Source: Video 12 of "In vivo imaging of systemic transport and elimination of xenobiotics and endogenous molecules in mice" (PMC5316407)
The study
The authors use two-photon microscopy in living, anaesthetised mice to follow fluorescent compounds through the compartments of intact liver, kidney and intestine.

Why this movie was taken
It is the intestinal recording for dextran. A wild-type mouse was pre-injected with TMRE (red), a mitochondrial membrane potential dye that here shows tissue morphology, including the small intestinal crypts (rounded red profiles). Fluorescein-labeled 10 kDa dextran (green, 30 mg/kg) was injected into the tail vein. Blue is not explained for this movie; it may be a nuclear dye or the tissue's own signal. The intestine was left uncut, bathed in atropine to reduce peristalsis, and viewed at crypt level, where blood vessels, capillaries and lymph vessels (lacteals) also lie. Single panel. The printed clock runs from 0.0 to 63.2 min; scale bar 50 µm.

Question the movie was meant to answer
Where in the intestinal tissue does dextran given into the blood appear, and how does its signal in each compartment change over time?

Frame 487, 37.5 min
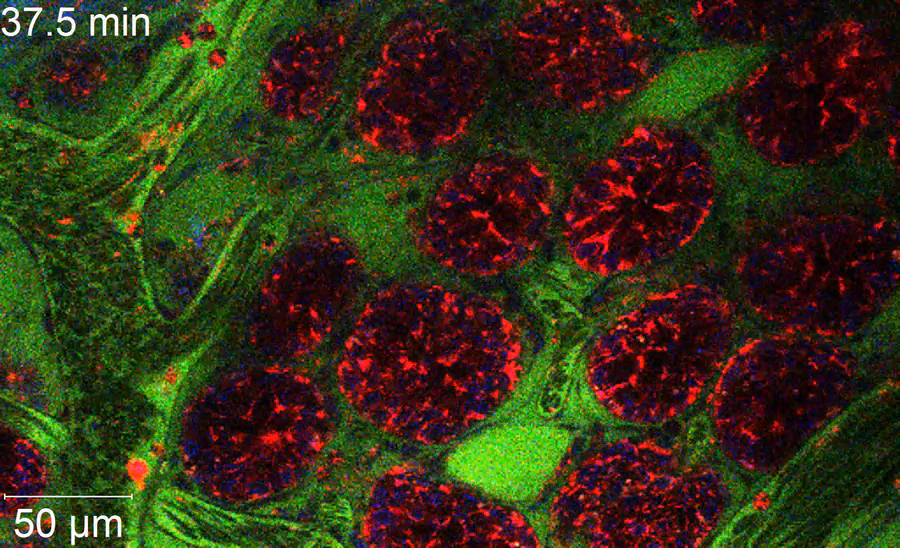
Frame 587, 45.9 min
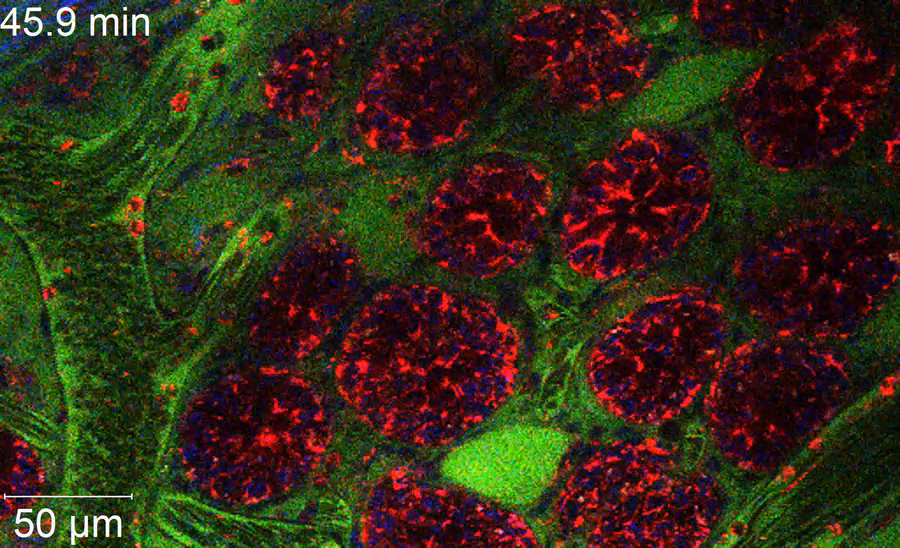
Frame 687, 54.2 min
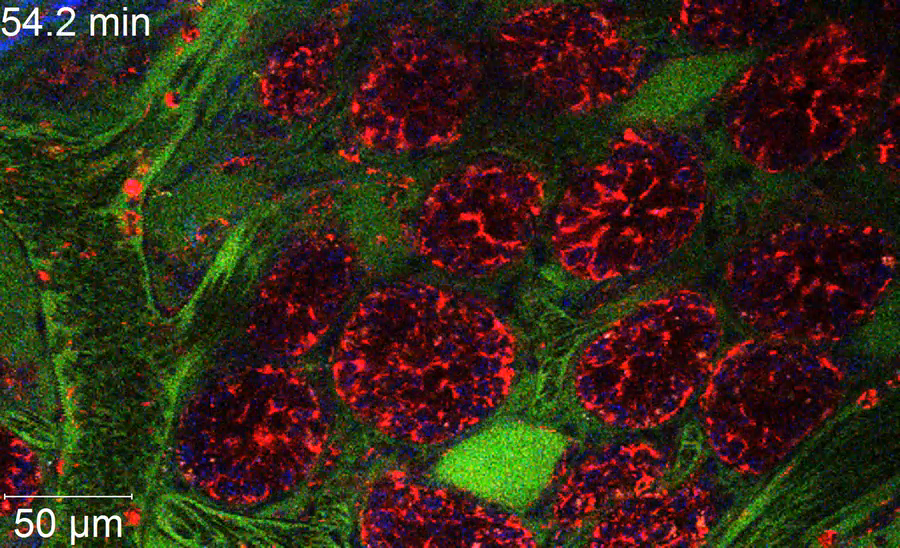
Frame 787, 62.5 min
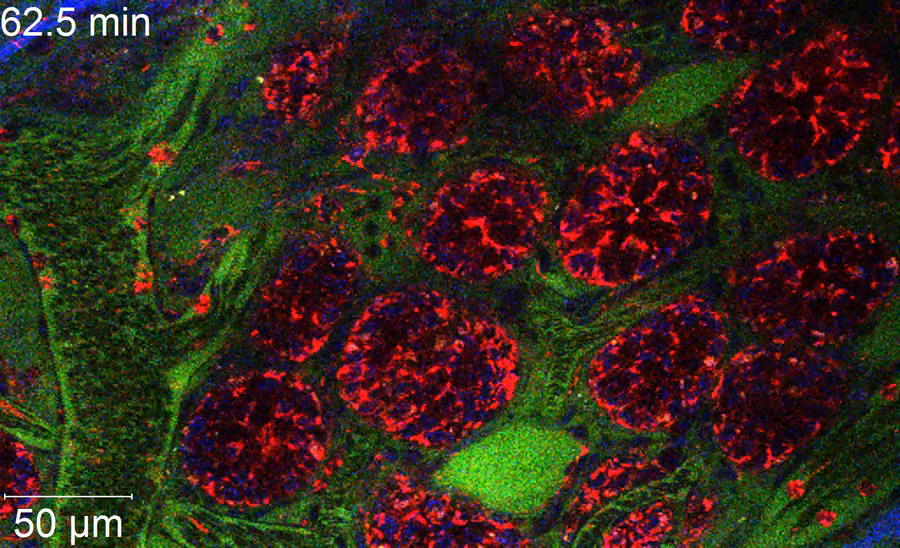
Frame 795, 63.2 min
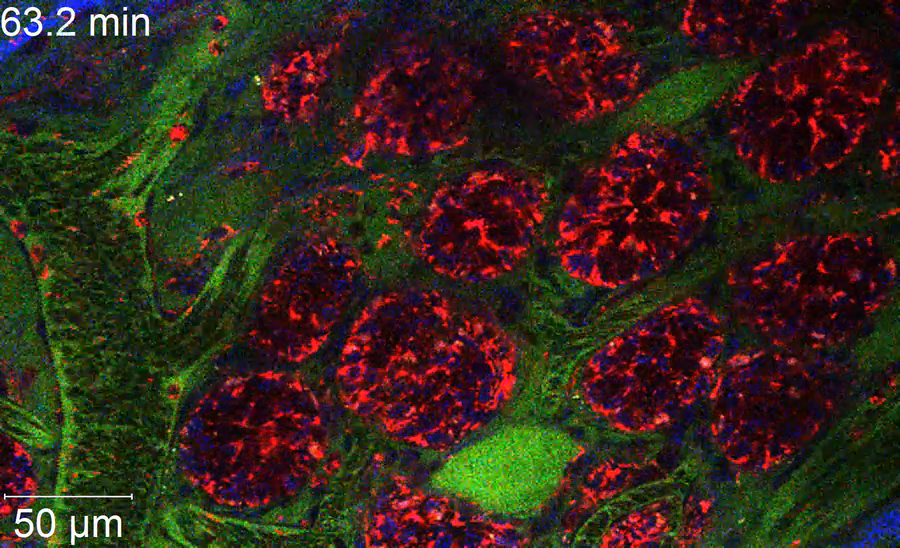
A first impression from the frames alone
Tiny puncta bright in both dextran and TMRE channels appear late outside the venule wall and multiply while surrounding dextran fades. Seen: no such spot is evident beside the branch corner in the early sheets. From about 35-37 min a tiny punctum is visible there, by about 54 min it is a short row, and by 59-63 min it is one or two brighter specks in nearly the same place. It strengthens while plasma and interstitial dextran fall, so it is not free tracer. Another speck is visible beside the small upper-left crypt at about 59-63 min. The notes do not mention these. Established: tissue macrophages and perivascular cells take up dextran by fluid-phase and receptor-mediated endocytosis and hold it in endosomes and lysosomes. Inference: this may be a perivascular phagocyte concentrating dextran, a cellular sink separate from renal and lymphatic clearance. Its presence in more than one channel also allows broad-spectrum autofluorescence (lipofuscin), light damage, or a fixed granule drifting into focus.

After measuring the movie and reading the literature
Late multicolour specks beside a gut venule
In one recording of one mouse, three tiny specks at two places in the gut wall became bright in red and green after about half an hour while the injected tracer around them faded, and the movie cannot tell whether they are swallowed tracer, the tissue's own glow or both.

The test that would decide this finding, a long TMRE recording of intestine without dextran, is not among the paper's movies. The only other intestinal movie ends at 4.8 min. The specks are therefore confirmed, but their cause is not.

What is seen: after intravenous dextran, the tracer fills the stroma and lacteal and then fades. Beside a venule branch corner, averaged and tracked frames show faint orange flecks until about 35 min, then a compact spot, a row of two or three, and finally two specks about 1.7 um wide. With one speck by the upper-left crypt, visible by 48 min, this makes three specks at two sites in one mouse. At the corner, the only site measured over time, red-green contrast climbs unevenly to about 130 grey levels while nearby green falls to 64. The exact onset is less sure, because early tracer was bright enough to hide green spots.

What they contain is untested. All three have more red than dextran alone, with R/G 0.72-1.10 by regression against 0.46 in the lacteal. That fits dextran inside a TMRE-positive cell, or broad autofluorescence possibly raised by light exposure. Blue does not decide: a simulated, colour-compressed spot of dextran plus TMRE nearly reproduces the observed colour.

I lean slightly to autofluorescence. The specks brighten most when tracer is low, and strong three-channel spots rise from 4 to 35 between 29 and 62 min, some within crypts that dextran scarcely enters. Several measurements oppose this. Ratios differ among specks. The corner became greener relative to red, as tracer uptake would predict. Weaker coincident spots did not increase, overall blue rose too, and pale crypt pixels were at most 0.2%. A no-dextran TMRE liver showed no clear build-up, though it is another organ. Drift into focus also remains possible without z-stacks.

Against dextran uptake, kidney tubule cells given the same dye show no visible puncta at 59 min. Late liver puncta are confounded by internalised lectin.

The paper's Fig. 9 shows stills only to 1.2 min and plots blood, lacteal and crypt signals. Fig. 8, the text and the legends do not mention the specks. The nearest paper opened shows intravenous dextran in vein-associated macrophages of mouse ganglia, with a related subset suggested in intestine. What is left as new is a live time course of three unidentified specks, so the interest is low.

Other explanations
(a) Dextran held in endolysosomes of a TMRE-positive perivenous phagocyte: about 40%. For: position by a venule; row of small granules; rising green share; compressed dextran + TMRE colour fits; intravenous dextrans fill vein-associated macrophages within 1 h in ganglia. Against: contrast accelerates as tracer falls; no visible tubule-cell puncta with the same dye in kidney at 59 min (seen by eye); fluorescein dims in acid lysosomes (established). No marker shows a phagocyte.
(b) Granules drifting into focus: about 13%. For: tissue shifts up to about 20 px, some sections change, no z-stack. Against: both sites brighten late while nearby wall and dark streak stay visible (by eye only).
(c) Noise or compression artefact: about 2%. Against: persistence over more than 100 frames in the same place; peaks about 200, not clipped.

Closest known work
Nearest opened: PMC10733632 (passages on dextran and intestine). Intravenous dextrans of 3-2,000 kD, albumin and IgG accumulate in macrophages of mouse dorsal root ganglia, peaking at venous capillaries or veins; the authors suggest the subset is shared across tissues, citing intestine. Same: intravenous dextran, perivenous position, about 1 h. Different: ganglion sections with macrophage markers. Left as new: only a live time course of three unidentified specks in gut stroma; uptake by a phagocyte in gut is not shown here. PMC7067862 (opened by keyword): macrophages line intestinal mucosal vessels; no dextran passage found. PMC6155010 (opened by keyword): two-photon small intestine; cites label-free autofluorescence imaging; no late granules in the passages read. PMC10939229 (opened by keyword): photodamage monitoring in general. PMC10378177: title and opening only.

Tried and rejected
Counting red-green coincident spots in the main movie: dominated by vessel edges early (436 at frame 101, 94 at 389, 113 at 789). The same count in other movies: contaminated by labels and nuclei. Blue as proof of autofluorescence: rejected, since compression alone lifts B/G of a dextran spot from 0.17 to 0.29-0.47 and a dextran + TMRE mix fits. One shared emitter from equal R/G at three specks: withdrawn, because regression ratios differ, 0.72-1.10. Three-channel counts as proof of spreading autofluorescence: weakened, because they rise only at the higher thresholds. Single-frame blue at the corner is noisy and merges with the adjacent blue streak.

